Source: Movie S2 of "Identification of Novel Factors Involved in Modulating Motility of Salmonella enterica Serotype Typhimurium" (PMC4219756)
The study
The authors screen 1023 targeted single-gene deletion mutants of Salmonella Typhimurium ATCC14028, mostly in Salmonella-specific genes, for movement away from the inoculation site on swimming agar (0.3%) and swarming agar (0.6%, LB with 0.5% glucose) at 37°C. Swarming is the collective movement of a bacterial population across a semisolid surface.

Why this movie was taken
It gives a microscope view of swarming by one mutant from the screen, a deletion of fimZ, which encodes a regulator of type 1 fimbriae. Companion movies show the wild type and another mutant (STM1630). It is a single greyscale panel with no fluorescent marker described and no printed labels, clock or scale bar. The original file name, fimZ_400x_6h, suggests 400x magnification and 6 h, but the paper does not say whether 6 h is time after inoculation or something else. Frame interval and duration are not stated.

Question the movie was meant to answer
How does a population of fimZ deletion bacteria move on swarming agar, and how does this compare with the wild type?

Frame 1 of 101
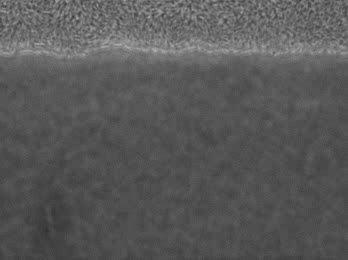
The bacteria are a fimZ-deleted Salmonella population at its frontier on soft agar, where a crowded layer of cells meets what is probably still uncolonised surface. Unstained cells make the contrast: on the populated side they form a dense, fine, rod-like grain with no consistent alignment across the population, while the agar ahead is nearly featureless, with no distinct cells or scouts in it. The boundary is continuous and gently undulating, and its bright rim probably marks where the thin fluid film carrying the cells slopes down to the agar.

In swarming Salmonella generally, rotating flagella stir and drive cells within such a film, and surface tension at its rim usually confines them. Thrust is not the only possible engine: on similar glucose agar, Salmonella without flagellar filaments still spread, though more slowly than wild type, probably because sugar fermentation makes osmolytes that draw water out of the agar (PMC12632270).

FimZ activates type 1 fimbrial genes and lowers flagellar expression, and cells lacking it have been reported to be unusually motile (PMC10598919). Losing it might therefore shift cells from adhesion toward motility, the possibility this movie can help test against wild type.

One frame shows a packed, cohesive front; whether its cells are swimming, or the edge advancing, only later frames can tell.

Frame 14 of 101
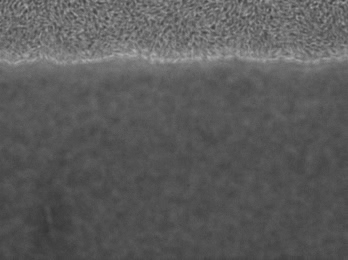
The fimZ mutant population is advancing as a group over the agar: its whole edge has moved forward by a little over one cell length on average, in small steps, while the fine texture of the agar ahead stays put, so this is real spreading rather than stage drift. The rim remains unbroken and no cells appear beyond it, supporting the idea that the film's surface tension holds them in. Its shallow bays and bulges shift and partly level out, with the deepest bay gaining most, probably because local pushes from cells compete with that tension.

Well behind the rim, the rod-like grain is completely rearranged from one frame to the next, far faster than the edge moves. This suggests cells are being stirred within the film, most likely by flagella. Within about two cell lengths of the rim, part of the pattern survives into the next frame, so the outermost cells change places more slowly, perhaps because the thinning film holds them.

The front is therefore slow compared with the stirring behind it. Slow wetting of new agar, limited fluid supply or sluggish rim cells could each set its pace, and growth may add pressure. Without a frame interval, no speed can be given.

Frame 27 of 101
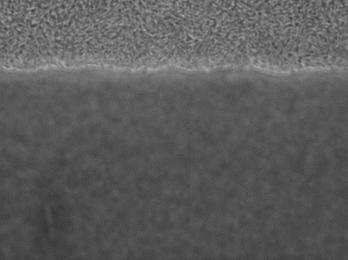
The fimZ mutant swarm keeps advancing at a nearly steady pace, gaining rather more than one cell length, while the texture of the agar ahead stays fixed. Cells deep in the layer change neighbours and orientation between successive frames, so their stirring far outpaces the front; those at the rim again change more slowly. The advance is thus probably set less by swimming speed than by how the film and its outermost cells move onto new agar.

The edge does not move equally everywhere: by the end, one short stretch lags its neighbours by about half a cell length, next to a faint stationary pale patch in the agar. Local roughness or dryness may be pinning the film there while cells and fluid push on either side. A diffuse pale band runs just ahead of the rim, as it has since the first frame; it could be a thin, cell-free fluid margin wetting the surface, though defocus at the sloping edge could look the same. No cells break out beyond it, so spreading remains collective.

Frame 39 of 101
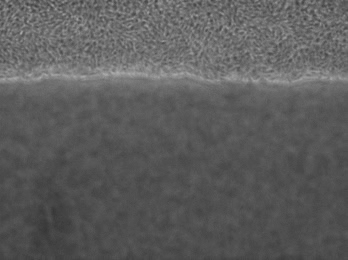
The fimZ mutant swarm is overcoming the local hold-up at its edge: the stretch that lagged has caught up with the neighbouring bulge, and the pale patch beside it has been overrun. The patch does not vanish; it stays visible at the same spot while cells rearrange around it, so it is probably a fixed feature of the agar or a particle on it. If it was pinning the film, the pin was weak. Cells and fluid arriving from behind, together with surface tension pulling the rim straight, were probably enough to release it.

The front gains a cell length or more on average, with the agar texture fixed, so the overall pace is little changed. A broad stretch elsewhere gained less and now trails by over half a cell length, so the lag has changed place, as expected if each segment depends on local wetting and on how hard the cells happen to push behind it.

Behind the rim, the mutant cells rearrange between successive frames without settling into lasting alignment, so stirring continues at full density. No cells escape beyond the rim: loss of FimZ leaves this population able to spread cohesively.

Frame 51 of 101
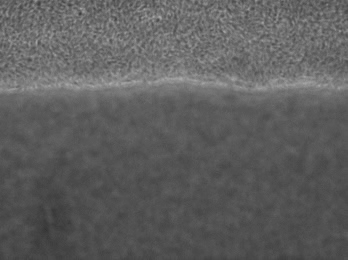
The fimZ mutant swarm is narrowing its trailing stretch from one side while the rest of it falls further behind. Cells and fluid along one flank have come forward, leaving a narrower, rounded bay. The bay floor still gained over half a cell length, but both flanks beside it gained more, so it now trails them by more than a cell length. Already wetted margin may help pull the edges of a lagging stretch forward, but that pull has not yet reached the floor.

On the advancing flank, two neighbouring pieces of rim surge in turn around the middle of the interval while a short recess between them waits. Each then slows, the recess catches up, and the small bulges level out. Short bumps are thus ironed out instead of growing into fingers or tendrils, which fits surface tension outweighing local pushes from the cells over short distances; over the wider bay, uneven advance still wins.

Much of the front gains a cell length or more, less in the bay and on part of the far side, with the agar texture unmoved, so the overall pace falls only slightly. The mutant cells still reshuffle between successive frames behind the rim, and none leave the film.

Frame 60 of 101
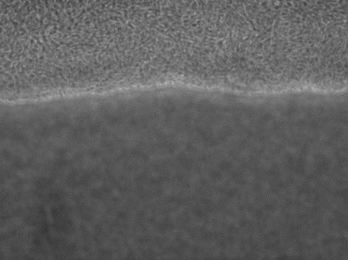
The fimZ mutant swarm is now advancing unevenly. One flank gains well over a cell length, while the rounded bay and the margin on its far side gain little more than half of one, so the front tilts. The bay persists, and its lag behind the fast flank has grown further.

On that flank, a small step separates a leading stretch from its slower neighbour. It hardly shifts sideways at first, then blurs into a smooth slope as the neighbour moves up. The film edge was probably held briefly at this spot, until the wetted margin beside it and surface tension pulled it free.

The mutant cells stay densely packed and reshuffle quickly well behind the rim, more slowly in the outermost rows, with no obvious difference behind the fast and slow stretches. That leans toward local wetting or fluid supply over differences in cell activity, though cell speeds cannot be followed here. The rim remains unbroken and no cells lie beyond it.

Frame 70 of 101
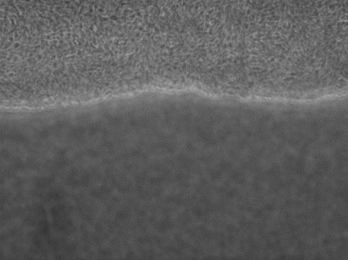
The fimZ mutant swarm makes its fastest local advance on the other flank. On the far side of the bay, where the margin had been slow, one spot gains well over a cell length, much of it in a surge near the end of the interval. Most of the remaining front, including the flank that led before, gains about one, so fast spreading is not a fixed property of one group of cells.

There the film pushes out a low bulge whose crest moves along the edge, away from the bay, and fills the neighbouring hollow. This probably reflects already wetted agar making the adjoining agar easier to wet. The bay moves forward without closing, and its floor widens beside a sharper shoulder, still more than a cell length behind the leading flank.

The pale band keeps its width and brightness ahead of the rim as the edge moves, so it travels with the front. This fits a thin leading fluid margin but does not rule out defocus.

Behind the bulge, the cells keep reshuffling with no lasting alignment, and none escape beyond the rim.

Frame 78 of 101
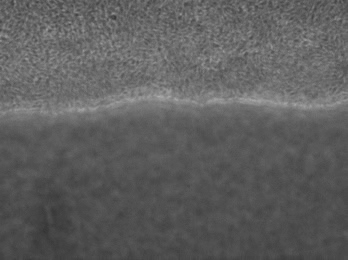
The fimZ mutant swarm is filling its bay from the shouldered side, by a hold followed by a release. The shoulder stays sharp through the first part of the interval, flattens about midway, and its film edge then surges well over a cell length, the largest gain on the front. The bay shrinks to a shallow recess around its former floor, which also gains about a cell length, so the hold on it was temporary.

The released stretch ends slightly ahead of the margin beside it, which has gained only about half a cell length, leaving a small notch and a new shallow hollow there. Surface tension alone should straighten the rim, not carry it past its neighbour, so cells and fluid arriving from behind probably add a push, although the overshoot is small.

The outer part of the flank that led the tilted front gains only about half a cell length, while the agar texture stays fixed, so the tilt eases. Cells reshuffle behind the rim throughout and none escape. Intermittent local wetting remains a plausible cause of the uneven spread, though differences in how cells push cannot be excluded.

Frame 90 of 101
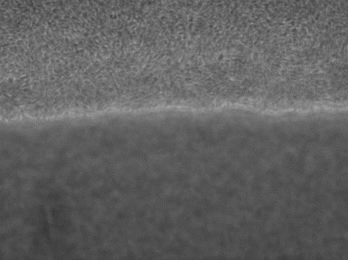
The fimZ mutant swarm finishes erasing its old bay. Cells and fluid carry the recess floor forward by well over a cell length. Rather less than half of this comes in a first quick surge; after a brief slowing, the floor keeps outpacing most of the front to the end of the interval, by which time the recess has levelled out. This is expected if a curved film edge is pulled straight by surface tension while the population pushes from behind.

The small overshoot left by the last surge stays near the same place along the edge as it moves forward, then softens late on. It does not grow into a finger, so a local lead is not self-reinforcing here. The hollow beside it almost stops through the middle of the interval and starts moving again only late, so it still lags. A short-lived sharper shoulder forms on its far side, probably another weak, temporary hold on the film.

The rest of the front gains ground, with the agar texture fixed. Mutant cells keep reshuffling behind the rim and none cross it, so spreading stays collective, with the fastest segment again changing place.

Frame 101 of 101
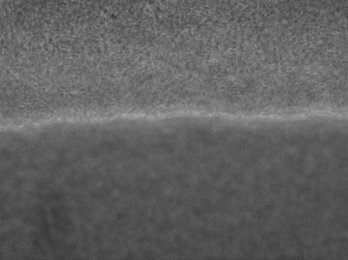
The fimZ mutant swarm clears its last marked hold-up, again by a hold followed by a release. The hollow beside the old overshoot lags and sharpens over roughly the first half of the interval, as its neighbours creep ahead. Its film edge then jumps forward, about a cell length within three frames, and leaves that part of the rim nearly straight. This stretch makes the largest gain on the front, well over a cell length. The population and fluid behind it probably kept pushing against a weak pin until wetted margins on both sides and surface tension freed it.

Straightness does not last: slight new undulations appear by the end, including a shallow recess farther along the edge, so pinning probably starts afresh on new agar.

The agar texture stays fixed, cells keep reshuffling behind the rim, and none cross it. Throughout the movie, cells lacking FimZ spread cohesively, in a stop-and-go way locally but steadily overall. Their rapid stirring suggests working flagella, though it does not show that flagellar thrust, rather than fluid drawn from the agar, moves the edge. Whether losing FimZ speeds spreading needs the wild-type movie and a known frame interval.

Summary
Salmonella cells lacking FimZ spread as one crowded, cohesive population. In swarming generally, flagella stir cells within a thin fluid film, while surface tension confines them; motility, growth and water drawn osmotically from the agar can all move the edge outward.

No clock is given, so times are frame numbers. From frame 1 to 101 the front gains roughly ten cell lengths over agar whose texture stays fixed, at a nearly steady overall pace that slows only slightly. Well behind the rim, cells are fully rearranged between successive frames, much faster than the edge moves; within about two cell lengths of the rim they change more slowly. Wetting, fluid supply or slow rim cells therefore probably limit spreading more than swimming speed does.

Locally, the edge stops and goes. A lagging stretch is released by frame 39. A bay narrows but deepens to frame 51 and the front tilts by frame 60; the fastest local advance changes flank by frame 70, and the bay fills between frames 70 and 90. Another hold-up clears before frame 101. Short bumps level out, no fingers form, and no cells are seen beyond the rim.

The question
The movie shows how fimZ mutants move: as a dense, actively rearranging layer with an unbroken front that advances steadily overall but unevenly along its length. Frames 1, 27, 60, 78 and 101 show the advance; frames 60–101 best show local holds and releases. The rapid reshuffling suggests that flagella work, although none are visible.

Alone it cannot compare mutant with wild type. In the companion movies, with similar cell grain and the same number of frames, the fimZ front moves about 1.7 times as far per frame as wild type, and the STM1630 mutant about 5 to 6 times as far. Wild type also keeps a cohesive, locally uneven rim, so stop-and-go spreading is not special to the mutant. If the frame intervals and agar match, loss of FimZ speeds spreading, but neither is stated and each strain has one movie. Faster spreading would fit reports that FimZ lowers flagellar expression and that its loss makes cells unusually motile (PMC10598919); these frames do not show the mechanism.

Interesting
1. The edge repeatedly lags, then jumps, at changing places (frames 39, 70–78, 90–101). This could mean weak pinning of the fluid film by agar: one lag formed beside a fixed pale patch that was later overrun. The pattern is clear, the cause only moderately likely. Vary agar wetness or add surfactant while tracking the edge; fewer holds on wetter agar would support pinning.

2. Cells near the rim rearrange more slowly than those behind, and a pale, apparently cell-free band runs ahead of the rim throughout, in this movie and both companions. The film may thin at its edge and hold cells there, but the bright rim and defocus could contribute to both. Confidence is low for the band and moderate for the slow rim. Fluorescent cells and tracers, with a focus series, could separate these.

3. The rod-like grain behind the front loses nearly half its contrast between frames 6 and 101, measured at the same distance from the edge, and becomes slightly coarser; wild-type grain loses much less. Cells may be stacking into a thicker layer, or focus may have drifted. Confocal imaging of fluorescently labelled fimZ and wild-type cells, with focus held, would measure layer thickness and cell density.

